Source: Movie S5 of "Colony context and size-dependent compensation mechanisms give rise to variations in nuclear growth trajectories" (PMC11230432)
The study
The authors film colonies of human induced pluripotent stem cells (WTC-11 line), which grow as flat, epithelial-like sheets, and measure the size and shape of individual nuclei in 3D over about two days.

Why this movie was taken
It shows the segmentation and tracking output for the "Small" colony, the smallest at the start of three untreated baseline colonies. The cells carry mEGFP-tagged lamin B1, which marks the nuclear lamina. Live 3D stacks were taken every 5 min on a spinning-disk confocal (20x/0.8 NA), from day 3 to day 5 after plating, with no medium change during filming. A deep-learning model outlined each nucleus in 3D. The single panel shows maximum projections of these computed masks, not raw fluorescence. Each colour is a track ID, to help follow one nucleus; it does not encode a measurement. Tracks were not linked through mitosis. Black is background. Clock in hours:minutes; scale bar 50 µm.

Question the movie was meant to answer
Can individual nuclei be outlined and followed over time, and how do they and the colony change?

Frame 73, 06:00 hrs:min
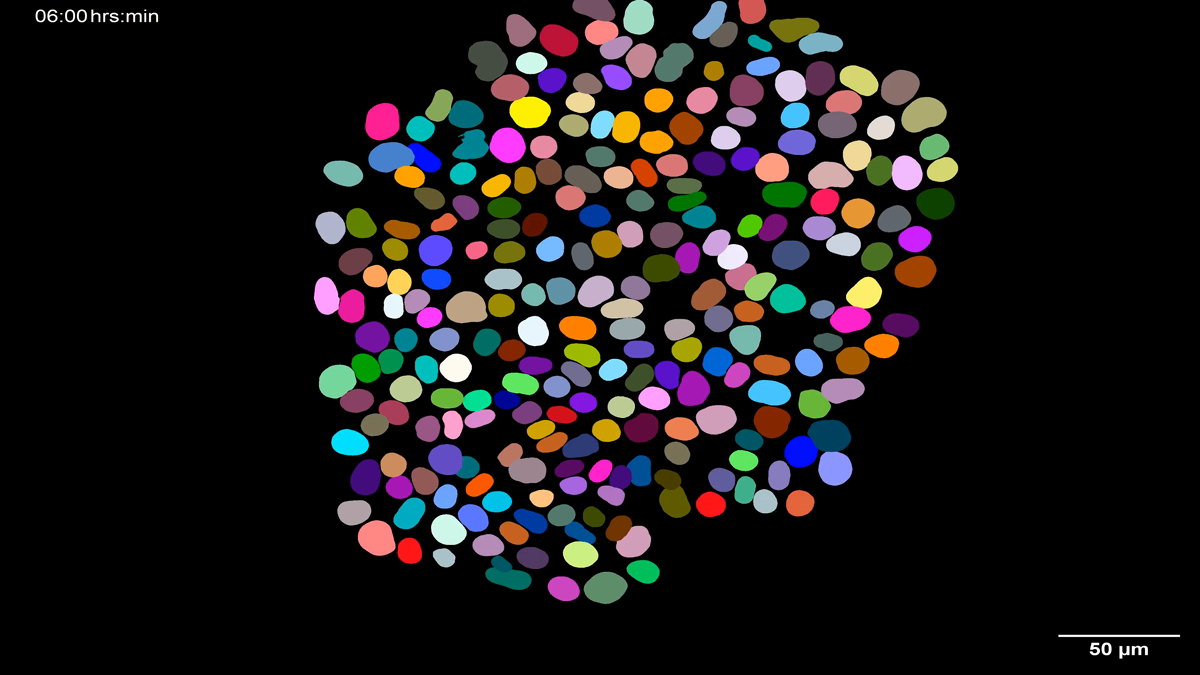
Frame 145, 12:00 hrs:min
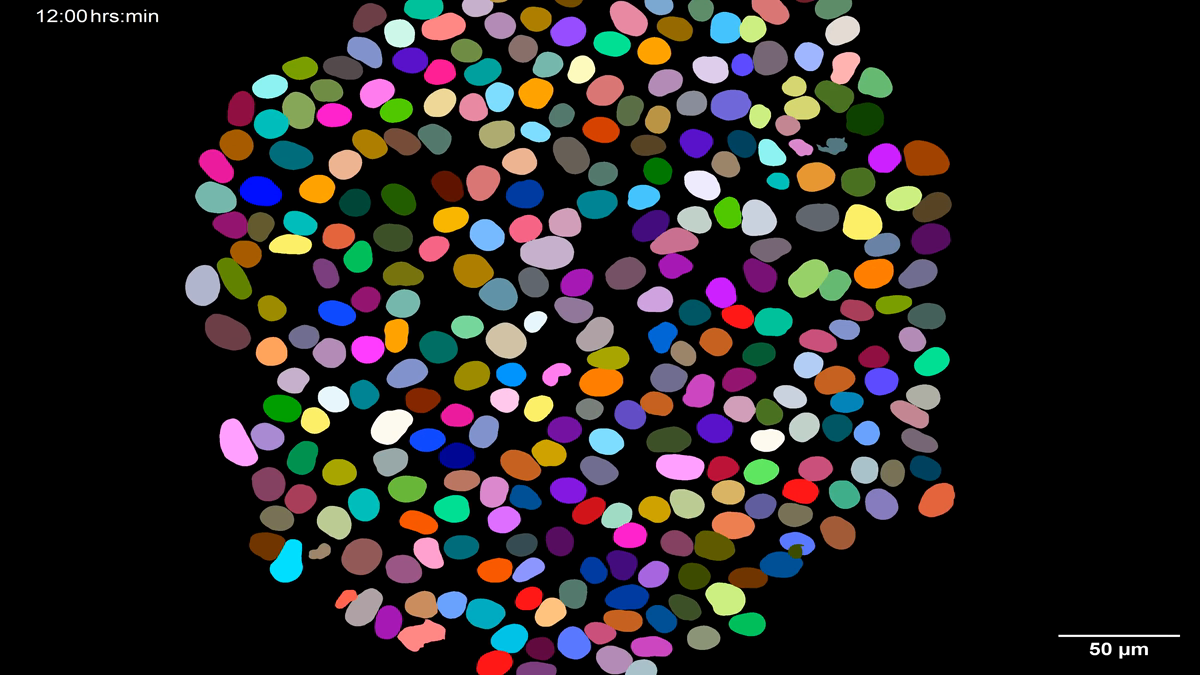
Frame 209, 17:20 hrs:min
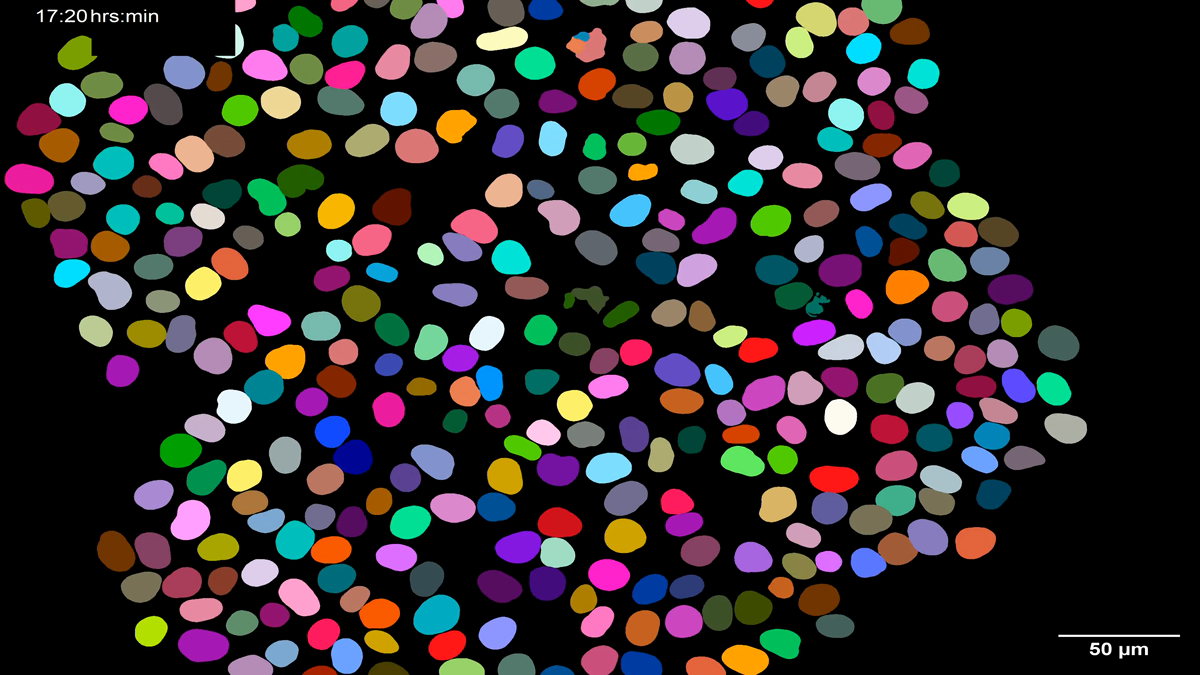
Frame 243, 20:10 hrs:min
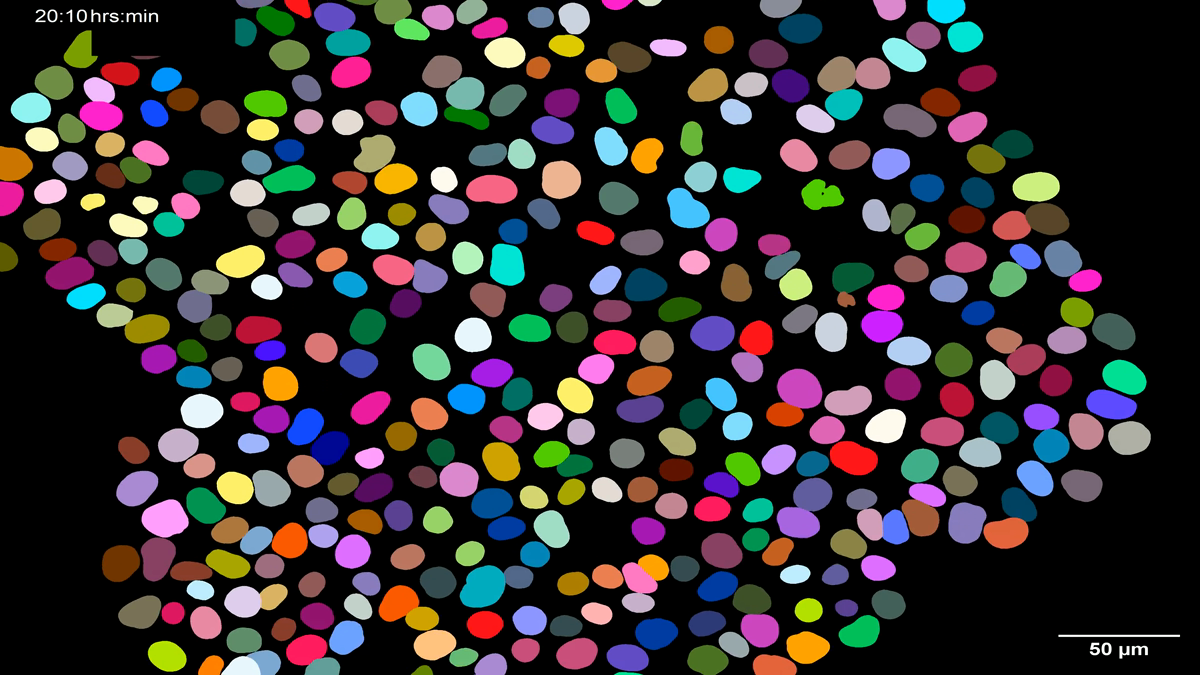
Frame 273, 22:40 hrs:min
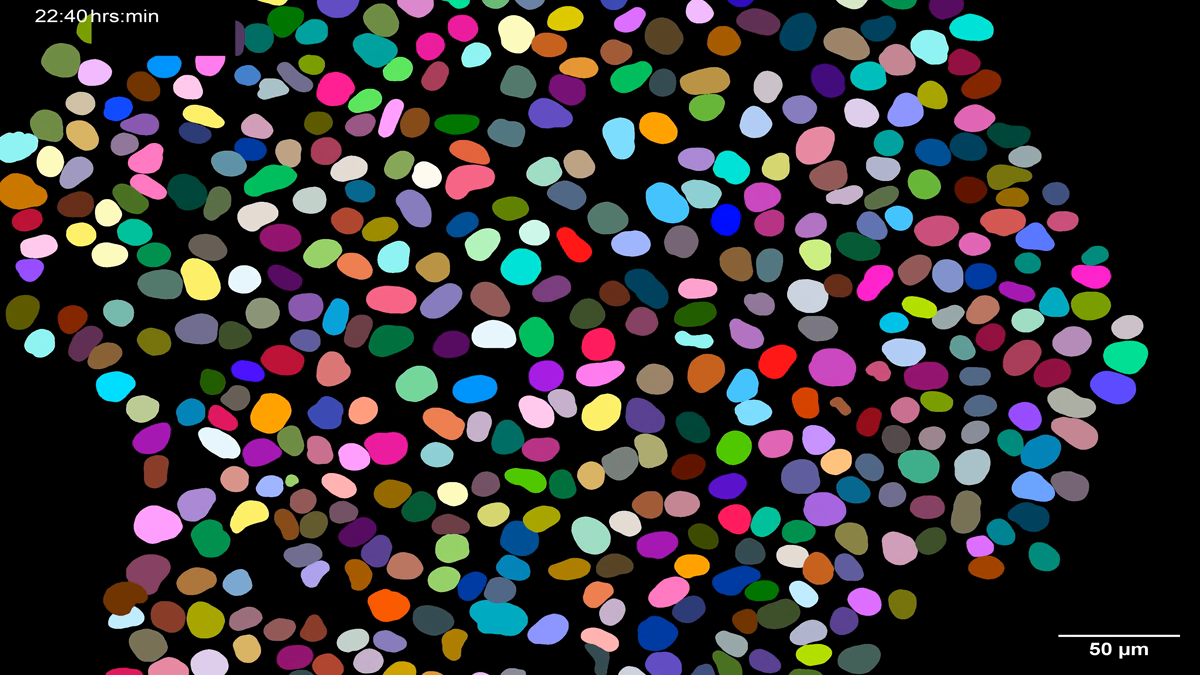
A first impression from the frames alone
A nucleus grows for about two normal cycles, then divides slowly into two oversized daughters. Seen, per the notes: one continuous track enlarges from 01:10 to about 33:45, reaching roughly 420 µm² when nuclei here usually divide after about 15 h. It breaks down as a unit at 33:50. Its lamina stays dispersed for about 80 min, against the usual 30–50 min, and it then gives two daughters of about 190–210 µm², against 100–135 µm² for other newborns of that age. Established: a skipped division leaves a polyploid cell, and extra chromosomes or centrosomes can delay mitosis. Inference: this cell skipped a division, grew in proportion, and still re-entered mitosis. Doubled newborn size would mean post-mitotic nuclear size scales with inherited content even in an abnormal division. Flattening inflates the outlines, and ploidy was not measured.

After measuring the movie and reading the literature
A giant nucleus divides late, then daughters die
One stem-cell nucleus kept growing for 32.6 hours instead of about 15, then took about 80 minutes instead of about 35 to re-form as two oversized daughters that both died within six hours; the paper already plots this class of nuclei, and only the slowness of the division is not in the parts of it that I read.

A nucleus in these iPS colonies normally grows for about 15 h, doubles its volume, loses its lamina and re-forms as two small nuclei about 35 min later. One nucleus did not. Born as one of an ordinary pair at 01:10, it reached a normal division volume, about 1,013 um3, at 15 h, just as its sister divided. It did not divide. Its mask is intact in 392 of 392 frames and its lamin rim in 75 of 75 frames viewed around that time. It grew to 2.7 times the median area, rank 1 of 390. The movie is squashed vertically, so the final area is about 490 um2.

Then it broke down, and daughters were outlined only about 80 min later. Of 349 normal-length cycles, four seemed as slow; all four proved to be matching errors. The two daughters were about 1.6 times the area of other newborns. The first reader stopped there. About 5.5 h later both fragmented.

The authors already describe this class: 53 long growers, 21 of them dividing into daughters that die, and large starting volumes in second-generation nuclei. Fig. S6 very probably plots this nucleus, at about 31.8 h and 1,950 um3, though I compared no track ID.

What was not found there is mitotic timing. Other tracks of 21 h or more gave 40-70 min in media-6 (n=5) and 40-70 min in media-5 (n=7), against a median of 35 in both. The shift is modest: 9 of 12 fall within the control range, none reaches 80 min, and five more could not be matched. Daughters of the shorter outliers were not clearly oversized.

The cause is untested. No marker reports DNA, and the daughters' volumes are not displayed. Re-replication is possible (0.5), but a long delay without it is almost as likely (0.45). Ordinary sisters together start at about 96% of their mother's final volume (Fig. 7C), so a large mother alone could give large daughters. Slow mitosis is not a reliable sign either: reported in some tetraploid lines (PMC7877541), absent in others (PMC10257419). Damage-induced bypass or delay is known in RPE1 (PMC12316910).

So the observation is confirmed for one nucleus. The missed division is shown; polyploidy and inherited-content scaling are not. The finding is essentially already in print, with a small, tentative addition about mitotic time. DNA content and a FUCCI reporter would decide.

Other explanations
1) Long G2 or G1 delay without re-replication, for example after DNA damage. For: continuous growth curve, death of daughters, and daughter size explained by mother size (Fig. 7C). Against: nothing decisive. About 0.45. 
2) Tetraploid from birth. Against: normal-looking small sister pair, 1 of 1 sister cycled normally. About 0.03. 
3) Track swap or two merged nuclei. Against: 392 of 392 frames, single rim, one breakdown. Below 0.01. 
4) Nuclear fusion. Against: area never changes by more than about 12% per frame after frame 45. About 0.01. 
5) Flattening only. Against: volume above 1200 um3 from 19 h, and 2.7 times neighbours in the same colony. Rejected for the mother; not excluded as a contributor to daughter areas. 
6) Imaging stress as the cause: untested.

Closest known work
Nearest, opened: PMC11230432 (source). Same: long growth, giant size, large second-generation starting volumes, daughter death. Left as new: only the measured lamina breakdown-to-re-formation time. 
PMC7877541 (opened): says tetraploid mammalian cells often progress through mitosis more slowly; small 4N DLD-1 clones do; nuclear volume does not always double with ploidy. Differs: drug-made stable clones. 
PMC10257419 (opened): diploid and tetraploid HAP1 mitoses are nearly equal untreated (34 and 30 min); against reading slow mitosis as a mark of tetraploidy. 
PMC12316910 (opened): G2 damage in RPE1 gives mitotic bypass to tetraploid G1 arrest; without p53 or p21, about 20 h G2 delay then mitosis. Gives both main rivals; differs in cell type and induced damage. 
PMC6411485 (not opened, abstract): mitotic errors and rapid apoptosis in human pluripotent cells.

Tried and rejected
Track swap, merge or fusion. Hidden breakdown at 12-25 h: none in 75 frames viewed. Four apparent controls as slow as the giant: all mismatches, which also shows that the automatic matcher makes errors in the tail. The giant itself was not matched automatically, so the matcher can miss the largest daughters, and its long-track counts may be biased. Frame-542 giant (26.7 h): no matched daughters, not counted. Frame-472 giant (26 h): abnormal, crescent-shaped daughters, so its 55 min is unreliable. The 21 h giant at frame 396 (45 min) had normal-looking daughters, against a uniform rule. Media-5 long-track daughters were not consistently oversized: 110-138 um2 in the two of 22 h, against 168 and 156/93 in longer ones, so doubled daughters are not a general feature of long growers. Movie S10 was not usable.

